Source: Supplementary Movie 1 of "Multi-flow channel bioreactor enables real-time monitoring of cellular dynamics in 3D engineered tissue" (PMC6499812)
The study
The authors build a four-channel flow bioreactor that fits under an upright confocal microscope, and use it to film fluorescent cells inside 3D engineered tissue kept under flow.

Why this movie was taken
It follows human adipose microvascular endothelial cells (HAMECs, Zs-Green, green) seeded with unlabelled human dermal fibroblasts in fibrin on porous PLLA/PLGA scaffolds. Constructs had 5 days of static culture, then direct flow (0.1 mL/min per channel). Channels 1-4 are four replicate constructs. Left block: endothelial fluorescence. Right block: the same four fields with Angiotool software segmentation (red, segments called as vessels; blue, called as junctions; green, cells). Red and blue are computed overlays, not stains. Per the methods, frames are 2D projections of z-stacks (400-600 µm deep, at least 30 planes) with contrast enhancement. One scan per hour; the printed clock runs from 7 days + 0 hours to 7 days + 80 hours after seeding. Scale bar 200 µm.

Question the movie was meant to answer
How do the endothelial cells, and the total length of segmented vessels, change over time under direct flow?

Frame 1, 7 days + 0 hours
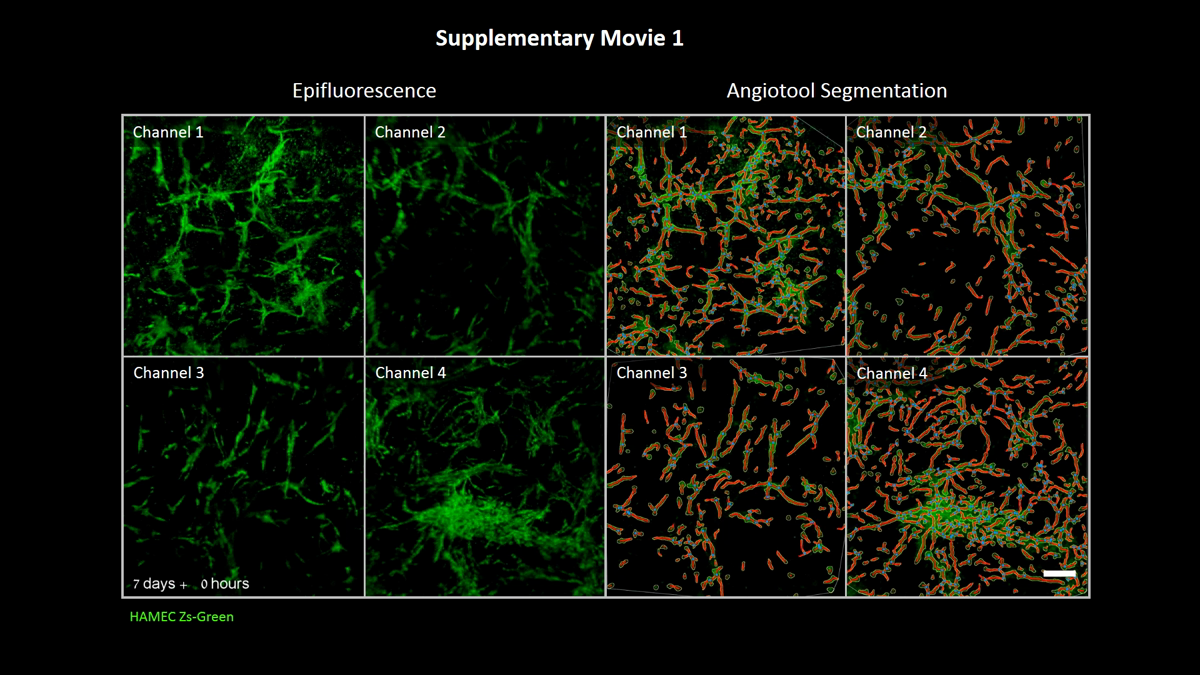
Endothelial cells from adipose microvessels are building a network in fibrin alongside dermal fibroblasts, which are present but unlabelled. In such co-cultures, endothelial cells typically elongate, migrate along the matrix and one another, and join into cords that may hollow into vessels, while fibroblasts supply growth factors, lay down matrix and pull on the gel. Flow improves nutrient exchange and can load the cells with shear, which endothelium elsewhere senses through junctional and surface receptors. The movie asks whether the network grows, holds or regresses under that flow; without a static control here, change cannot be credited to flow alone.

At day 7, after about two days of flow, assembly is under way but uneven. Channel 1's endothelial cells have joined into thick, branching multicellular cords. In channel 2, cords border a sparsely populated region, perhaps following scaffold pore geometry. Channel 3 holds mostly separate spindle-shaped cells, many sharing an orientation, with few connections. Channel 4 is the most densely populated, with a crowded mass from which strands radiate, possibly a seeding cluster or a contracted region.

Angiotool also marks isolated elongated cells as vessel segments, and projection can make strands at different depths appear joined, so segmented length reports elongated endothelium rather than perfused vessels; no lumens are resolved.

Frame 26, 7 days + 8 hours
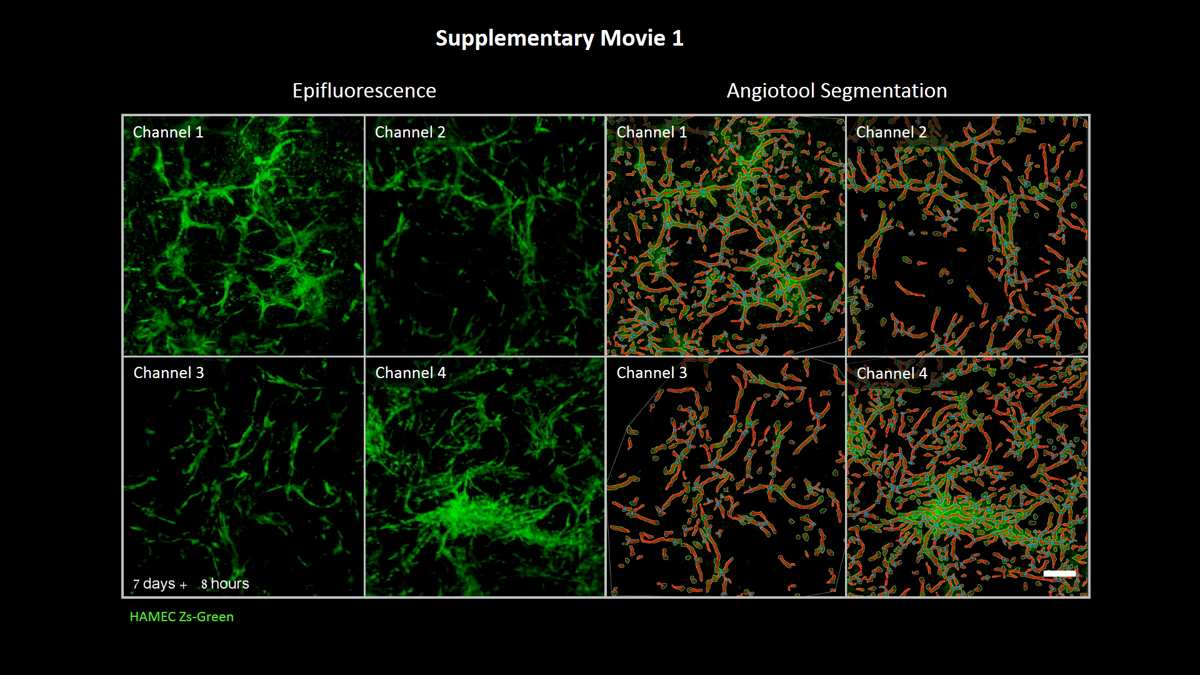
Endothelial cells are remodelling locally while the larger cords hold their layout. Channel 1's main branches keep their positions over eight hours, suggesting adhesion to neighbours and matrix stabilises them, while finer processes around them change shape. Beside channel 2's sparse region, a short cell group has stretched into a longer, slender strand, but the region stays largely unbridged. In channel 3, cells in the lower middle now lie closer together in a loose chain, consistent with migration and alignment, although overlap in depth could mimic contact. Channel 4's dense mass persists, and its strands look more distinct and drawn out along its long axis, probably from cell elongation, perhaps helped by fibroblast traction on the fibrin.

Segmentation picks up more short pieces in places, but fluorescence dips and recovers between scans, so small gains in length or brightness are not firm evidence of growth. So far this is reorganisation, with no clear large-scale expansion or regression.

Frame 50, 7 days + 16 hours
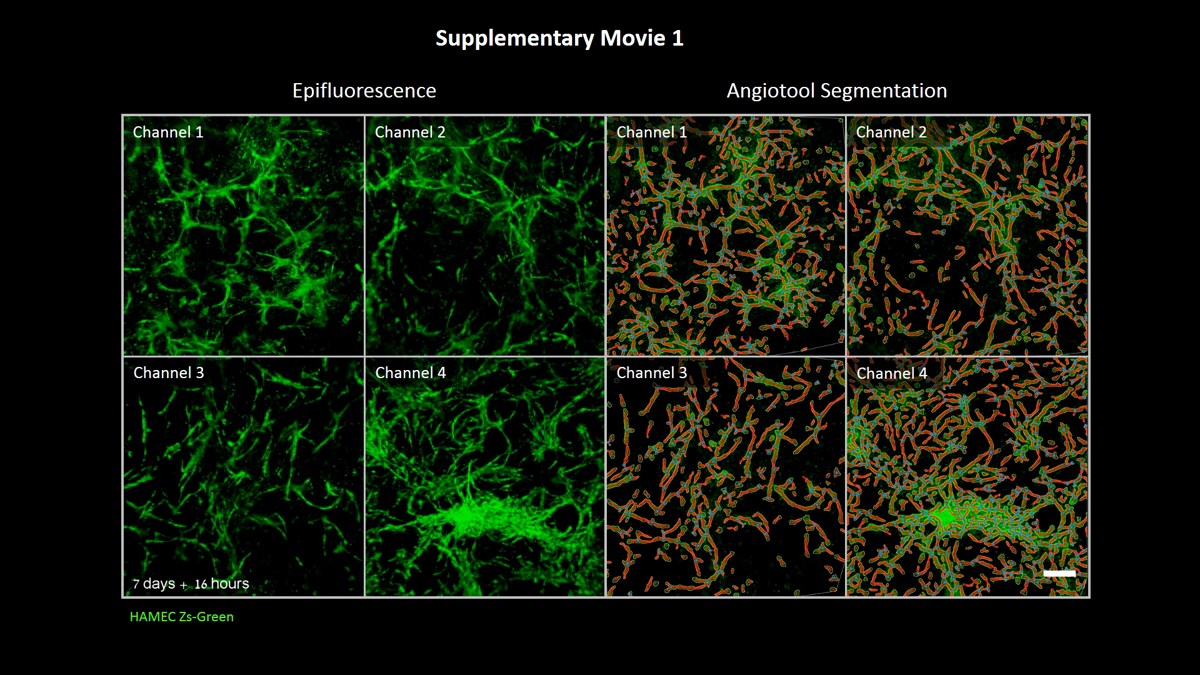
Endothelial cells are lengthening and linking up mainly where the network was sparse, while established cords persist. In channel 3, short separate pieces give way to longer spindles and loose chains, and segmentation now follows more continuous paths, as expected if cells extend along fibrin and contact neighbours. Around channel 2's sparse region, the strand on one flank reaches further along the margin and a few slender cells now lie inside, but nothing spans it, so recruitment along existing edges seems easier than crossing the gap.

Channel 4's strands more sharply outline a rounded, cell-poor opening nearly 200 µm across beside the dense mass. They may be bundling around a scaffold pore or being drawn aside by traction; it is too large to assume it is a lumen. Channel 1 keeps its main branches, though its upper hub looks looser.

Segmented length rises by about a quarter in channel 2, a third in channel 3 and a tenth in channel 4. Fluorescence climbs scan by scan over the same hours, nearly doubling in channels 2 and 3, so improved detection probably exaggerates real elongation. Only channel 4's length rises mostly in one step, between 10 and 12 hours.

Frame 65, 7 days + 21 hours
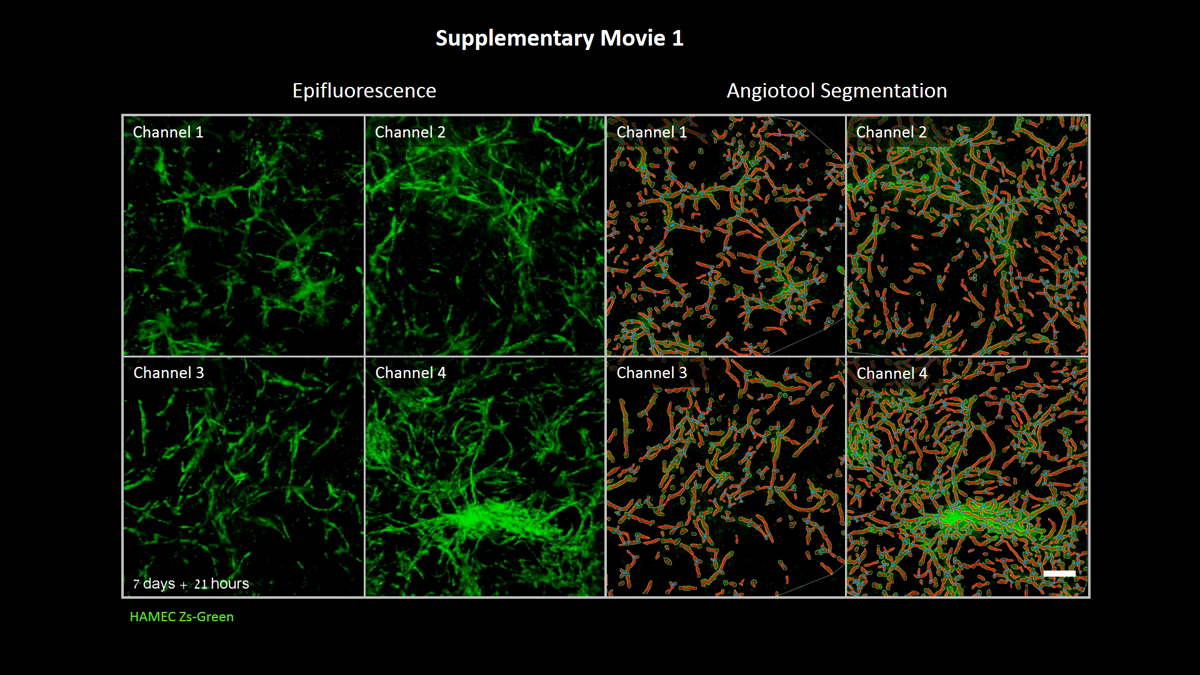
Endothelial networks in the four constructs are now diverging, with channel 1 thinning while the others mostly rearrange. Channel 1's cells keep the main branch layout, but the cords look slimmer, the upper hub loses density and many small bodies around it fade, so segmented length falls. Unsupported processes may be retracting, or cells may be rounding up and dying. Because channels 2 and 3 do not dim in parallel, bleaching common to all four is a poor explanation. Much of channel 1's dimming arrives in the single hour after 16 hours and then flickers, so a focus or illumination change in this construct probably adds to any real loss.

In channel 2, cells along the upper cords spread into more numerous, partly parallel strands, while the sparse region holds scattered short cells and remains unbridged. Channel 3's spindles keep their shared orientation, with modest crowding in the middle.

Channel 4's dense mass persists, but its end away from the rounded opening recedes by roughly 90 µm. The opening itself stays framed by arching strands in nearly the same place, which suits a scaffold pore or tensioned fibrin better than chance overlap.

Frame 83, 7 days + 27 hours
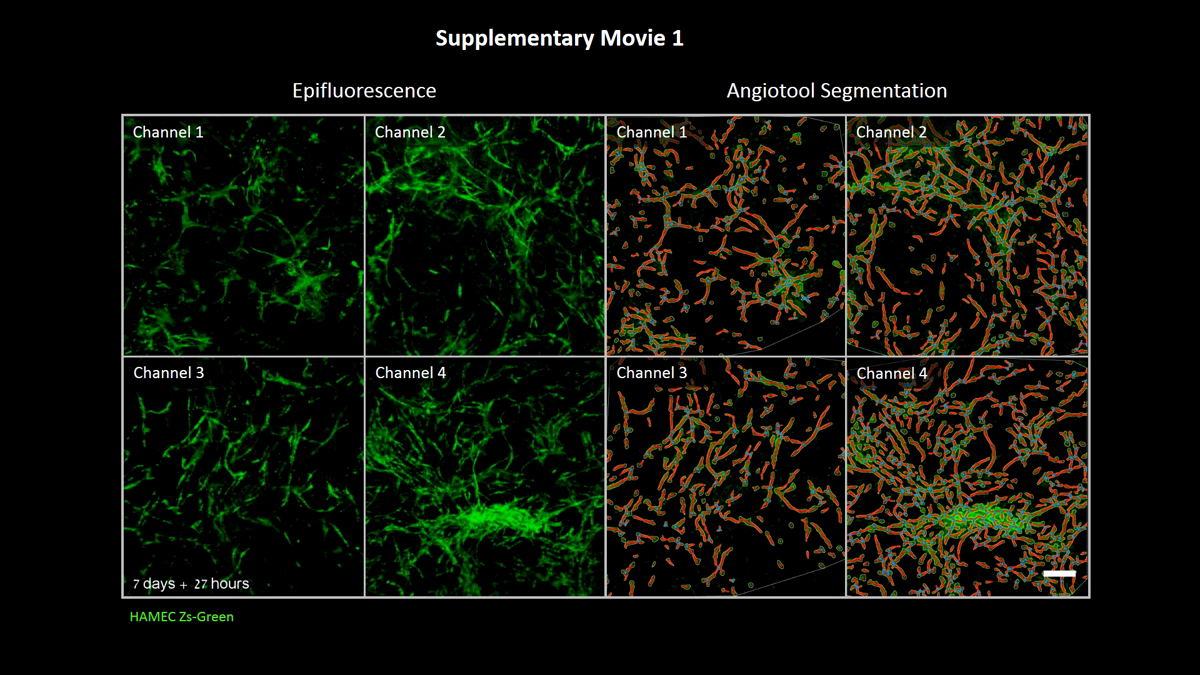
Endothelial cells keep rearranging within a largely stable layout, while channel 1 thins beneath a strong hourly flicker. Its small bodies and fine branches return at 22-23 hours, fade at 24, return at 25-26 and fade again at 27. Cells could not die and regrow that fast, so these swings are fluctuating detection, probably focus or illumination. Yet even the best scans stay about a quarter dimmer than at 16 hours, and the thick trunk above the upper hub remains broken into small bodies, so some cords are probably coming apart.

Channel 4's dense mass shrinks to about two thirds of its 21-hour area, mainly because one end recedes by some 150 µm. The rounded opening at its other end loses its outline after about 22 hours, as the strands framing it open out, which favours a transient arrangement over a fixed pore. In similar constructs, clusters diminish as cells sprout from them (PMC4673462); here cells may be leaving that way, or traction may be condensing the mass.

Channel 3's spindles still share an orientation, but the crowding in the lower middle has loosened, so those contacts were probably weak or only overlaps in projection. Channel 2's sparse region remains unbridged.

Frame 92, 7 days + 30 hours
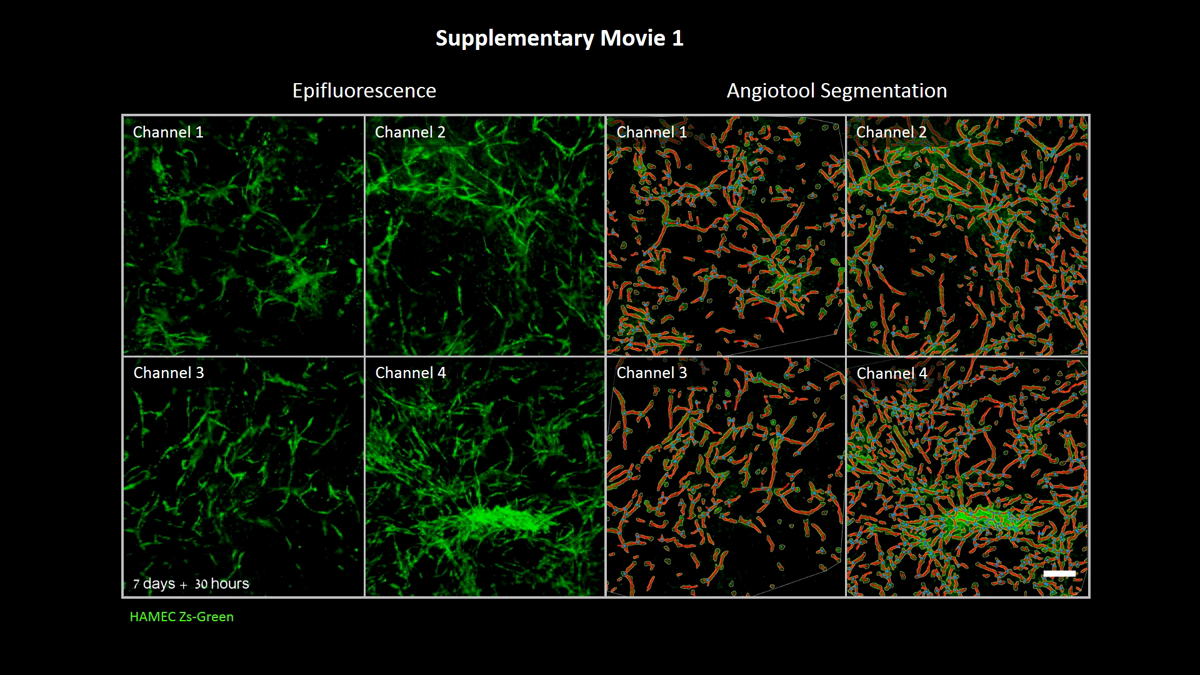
Endothelial cells make only small local adjustments over these three hours, and all four networks keep their layout. That persistence suggests cell-cell and matrix adhesions hold the main cords while individual cells shift around them. Channel 1's branch framework stays in place, though its upper cords are gapped, and small bodies around it are again more visible, the same recurring fluctuation as before rather than regrowth. Channel 2's margin strands persist, and the scattered cells inside the sparse region still have not joined across it.

In channel 3, spindles change length and spacing but keep their shared orientation. A branched chain on the right remains traceable, so some contacts there may be more durable than those that loosened lower down.

Channel 4's mass keeps its area and outline, with strands still converging on one end and others visible below it. The shrinkage seen up to 27 hours has therefore paused, and the strands that had become less prominent are still present. Segmented length shows no convincing net gain or loss.

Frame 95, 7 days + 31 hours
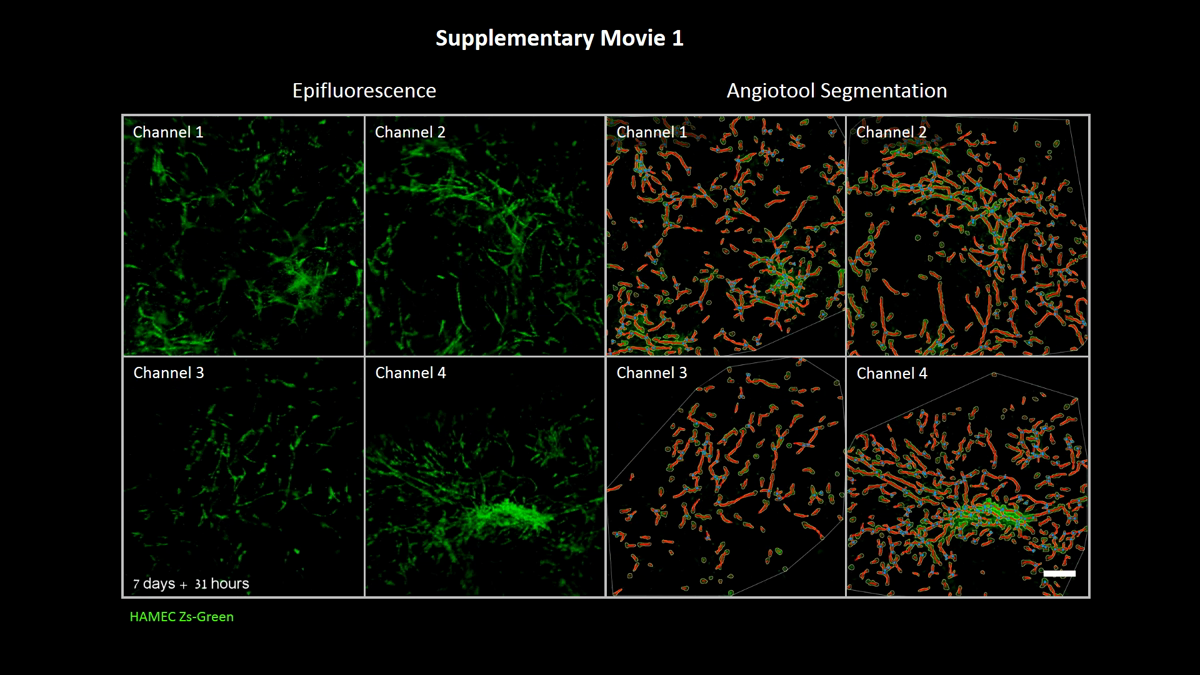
Endothelial cells in channels 2-4 drop out of view within one hour, their fluorescence falling by more than half, too fast and too synchronous to read as ordinary network regression. Channel 1 dims by about a third, within its usual hourly swings. The densest assemblies persist: channel 1's lower hub, channel 2's upper arc of cords and channel 4's compact mass. Channel 3's spindles break into short, faint pieces and its right-hand branched chain is no longer continuous.

The loss is selective. Cells near the field margins fade most, yet in channel 2 a slender strand inside the sparse region looks longer and more continuous, and in channel 4 long parallel strands stand out leading to the mass. Structures that remain lie within about 20 µm of their earlier positions, so the tissue did not slide sideways. A changed imaging depth or illumination probably explains most of this, although a disturbance of flow or medium could also make cells retract.

In the companion movie, constructs under bypass flow in a second bioreactor show no such drop at this time, so the cause lies in this bioreactor or its imaging. The fall in segmented length is therefore not yet vessel loss.

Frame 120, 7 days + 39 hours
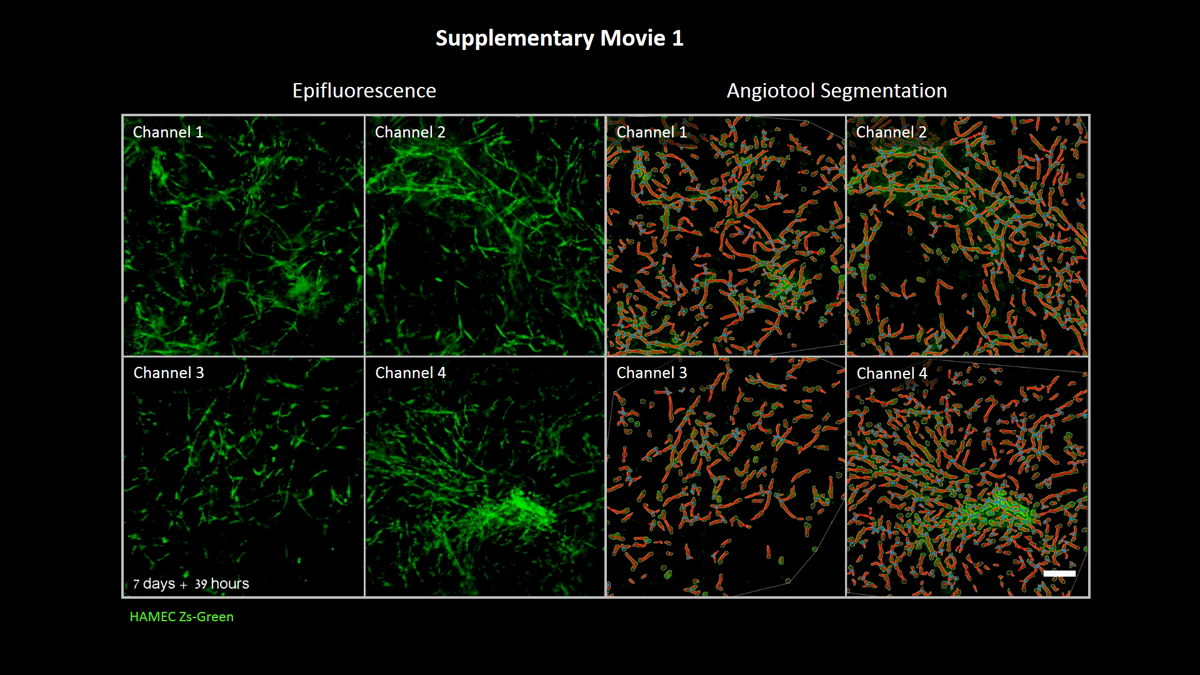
Endothelial cells come back into view only partly, so the loss at 31 hours mixed failed detection with some lasting change. Channel 1's main branches return in their former places at 32 hours, fade by 34 and return again, too fast for retraction and regrowth. Channel 2 recovers its segmented length gradually, by 39 hours. Channels 3 and 4 regain about two thirds of their earlier fluorescence, and their margins stay depleted: channel 3's lower-left cords and channel 4's strands along the upper edge and beyond the far end of the mass do not return. Those cells may have retracted, or may now lie outside the imaged depth.

Channel 4's strands become a fuller fan converging on the mass, whose bright core gathers at one end. Cells probably elongate along matrix aligned by traction. In channel 2, cells along the sparse region's flank form a more continuous strand, while the slender strand inside shortens after 36 hours, perhaps retracting for lack of neighbours. Its upper cords look longer and interlinked, but the surrounding haze and brightening at 39 hours probably exaggerate this.

Channel 3 has scattered spindles without a continuous network. The higher segmented length is therefore mainly recovered detection, not demonstrated growth.

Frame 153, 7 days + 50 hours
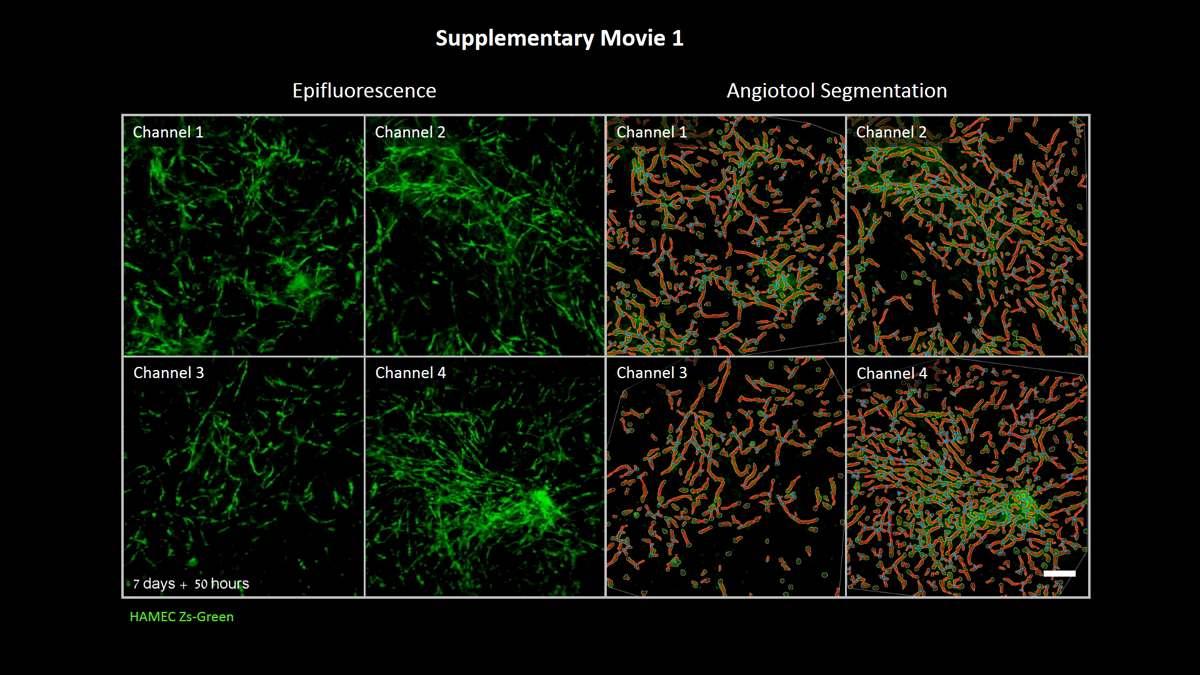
Endothelial cells are spreading into thinly occupied matrix while the crowded assemblies reorganise. In channel 2, more slender cells lie inside the sparse region, building up over several scans, mostly along its lower and right sides; only its upper left stays largely empty. This probably reflects migration from the flanking strands, although cells entering the imaged depth or dividing could contribute. It weakens my earlier view that cells mainly follow existing edges, yet no continuous cord spans the gap. The upper cords look more broken into parallel spindles, perhaps as cells loosen from them.

Channel 4's mass concentrates into a bright node at its right end, trailed by a fainter band, and this brightest part advances about 140 µm in eleven hours. Fan cells shift only some 10-40 µm and those below hardly move, so drift of the whole construct cannot explain it; migration toward that end or local traction could. Channel 1 keeps its lower hub, with shorter, separate spindles around it. Channel 3 dips at 46 hours and recovers, so that was not regression; its upper-left strand looks more continuous. Added segmented length here partly reflects dispersed cells, not connected vessels.

